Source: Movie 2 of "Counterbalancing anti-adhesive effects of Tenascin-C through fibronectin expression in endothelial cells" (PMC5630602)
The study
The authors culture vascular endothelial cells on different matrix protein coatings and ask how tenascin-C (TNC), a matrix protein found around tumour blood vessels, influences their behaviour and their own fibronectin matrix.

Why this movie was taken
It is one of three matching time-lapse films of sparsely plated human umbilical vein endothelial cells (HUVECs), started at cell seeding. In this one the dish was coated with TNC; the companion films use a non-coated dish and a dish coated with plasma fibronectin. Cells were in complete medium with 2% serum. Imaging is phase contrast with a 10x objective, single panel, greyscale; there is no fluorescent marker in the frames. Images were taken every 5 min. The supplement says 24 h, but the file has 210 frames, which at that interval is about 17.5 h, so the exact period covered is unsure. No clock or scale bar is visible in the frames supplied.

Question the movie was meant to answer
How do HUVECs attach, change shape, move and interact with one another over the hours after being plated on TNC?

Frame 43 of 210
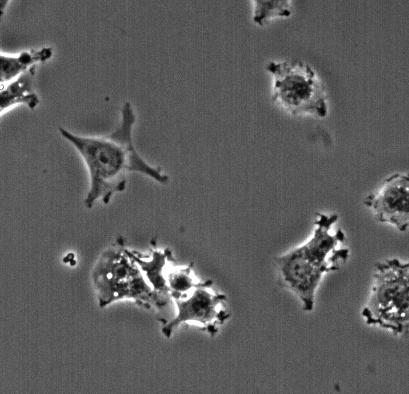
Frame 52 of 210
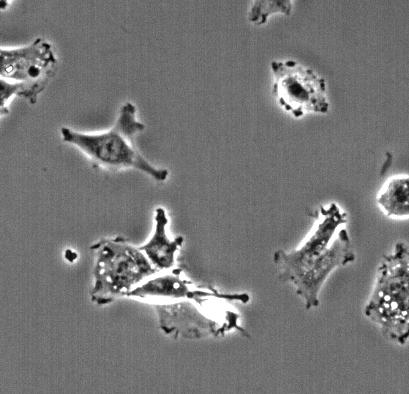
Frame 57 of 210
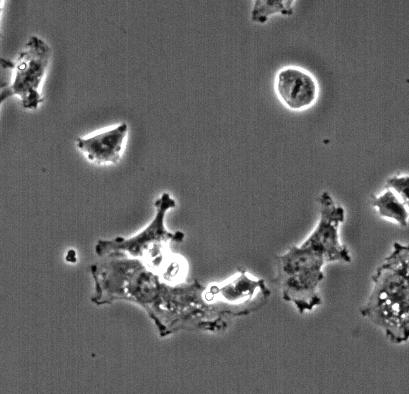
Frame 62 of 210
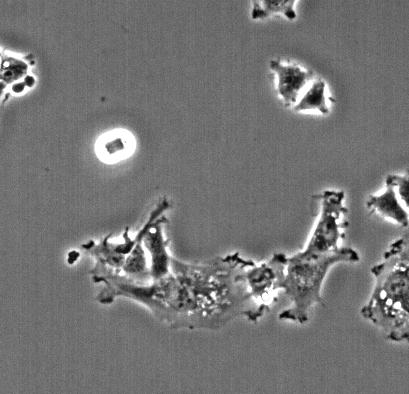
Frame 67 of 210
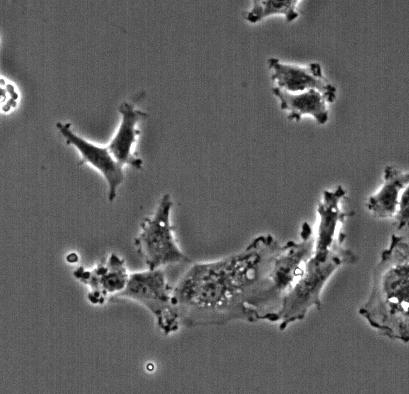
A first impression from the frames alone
Daughters return to the mother's arm-tip sites after complete rounding. Seen: the star cell keeps an upper and an upper-left arm tip at nearly fixed places in frames 42-52. It is a smooth sphere at 60-62. At 66-67 each daughter's outer arm ends at almost exactly one of those two places, judged by eye. A stationary debris particle near the clump argues against stage drift. The upper site appears to stay occupied until about 84-90. Established: retraction fibres and residual integrin adhesions can guide re-spreading after mitosis. Inference: on a weakly supportive TNC coat, the few workable adhesion sites, or patches of cell-made matrix, may be inherited across division, which would explain re-spreading within minutes. No fibre is visible during rounding, so the physical memory is unexplained here.

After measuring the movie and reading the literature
Daughter cells reuse their mother's old footholds
In one dividing blood-vessel cell on tenascin-C, the two daughters put arms back, within about 35 minutes, near the four places where the mother's arms had ended; a second cell showed this only briefly, and the cause was not tested.

The cause cannot be tested here: there is no adhesion, membrane or fibronectin label, and no fibre was cut. What can be tested is whether the arms return, and in 1 of 2 scorable divisions on tenascin-C they clearly do.

When an attached cell divides it pulls in its arms and becomes a ball. The daughters of one star-shaped endothelial cell then put arms back where hers had been. Her tips in frames 52-54 lay near 65, 162, 272 and 332 degrees; the daughters' in frame 70 at 67, 162, 272 and 332. Those frames were chosen by eye. Using every detected tip in frames 42-55 and 65-72, 48% of daughter tips fall within 10 pixels of a maternal tip, against 9% after rotation, and no rotation does better than zero. Without division, the same cell scores 61% over a shorter interval, so the arms survive division about as well as they survive ordinary time. Drift does not explain it.

Several results limit this. The very last maternal shape predicts the daughters less well: 5 to 8 of 72 rotations do as well. The upper-left arm had been abandoned before rounding, yet that older site was reused. No fibre was detected on the round cell, though the test could barely see a known thin spike. The second tenascin-C division matched for about half an hour (46% against 19%) and then loosened (34% against 18%).

Other coatings do not support a tenascin-C effect, but cannot exclude one. One uncoated division keeps the mother's axis roughly and never matches best at zero. On plasma fibronectin one rounded cell visibly keeps fibres at one pole and a daughter extends there. On cell-derived matrices re-spreading over the old area is by eye only, one division per film.

The best explanation is the known one. Ganguli and colleagues state, and measure, that daughters respread along retraction fibres into the mother's footprint. Long-lived substrate patches remain a serious rival, because an abandoned site was reused. Figure 4 shows more fibronectin on tenascin-C, but mostly at 48 hours, whereas this division is at about 5. In the passages and figures examined, the source paper does not discuss division.

I conclude that this is one clean example of known adhesion memory, in a setting I did not find described. Labelled fibronectin, or cutting fibres during rounding, in many divisions per coating would decide what holds the memory.

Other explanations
(1) Persistent substrate patches (cell-laid fibronectin, membrane remnants or coat defects): about 35% as a contributor, 15% alone. For: an abandoned site was reused, and three sites persist from about f28-32. TNC raises fibronectin expression and gives a dense branched matrix at 48 h (Fig. 4), but this division is about 5 h after plating. Against: nothing visible at the sites; no label.
(2) Chance or preferred four-arm geometry: about 5%. Zero rotation is best in the unselected test, but 1 of 72 is its floor and n=1 clear cell.
(3) Neighbour guidance: about 5%; could help the lower-right arm, not the upper arm.
(4) Drift or repeated frames: rejected.
(5) A TNC-specific effect: about 5%. The second TNC cell does not hold the pattern. The uncoated cell matches less exactly, but 1 cell per coat cannot test a difference.

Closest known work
Nearest: PMC7614879 (opened; Ganguli et al. 2023, MCF10A). It says daughters respread along retraction fibres to re-occupy the mother's footprint and measures shape overlap. Same phenomenon; left as new is only the setting (one HUVEC on tenascin-C) and reuse of one site given up before rounding. PMC7423972 (opened): review; mitotic cells held by retraction fibres and atypical adhesions. PMC7619237 (opened): endothelial division shape and symmetry, including HUVECs on fibronectin patterns; no tip-by-tip return in the passages read. PMC4910015 and PMC10104879: abstracts only. One tenascin-C plus mitosis search found no match.

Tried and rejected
Drift and repeated frames. Debris template tracking failed, r 0.22-0.39 apart from the template frame. Fibre search in averaged round frames: 330 deg darkest but near a neighbour's halo, and the control was weak. First segmentation picked up phase shade-off and was replaced. The 2 px figure rests on hand-picked frames and was replaced as main evidence by the all-tips test. Clump and right-edge TNC divisions not scored (neighbours, frame edge); Movie 3 f33-42 equivocal.

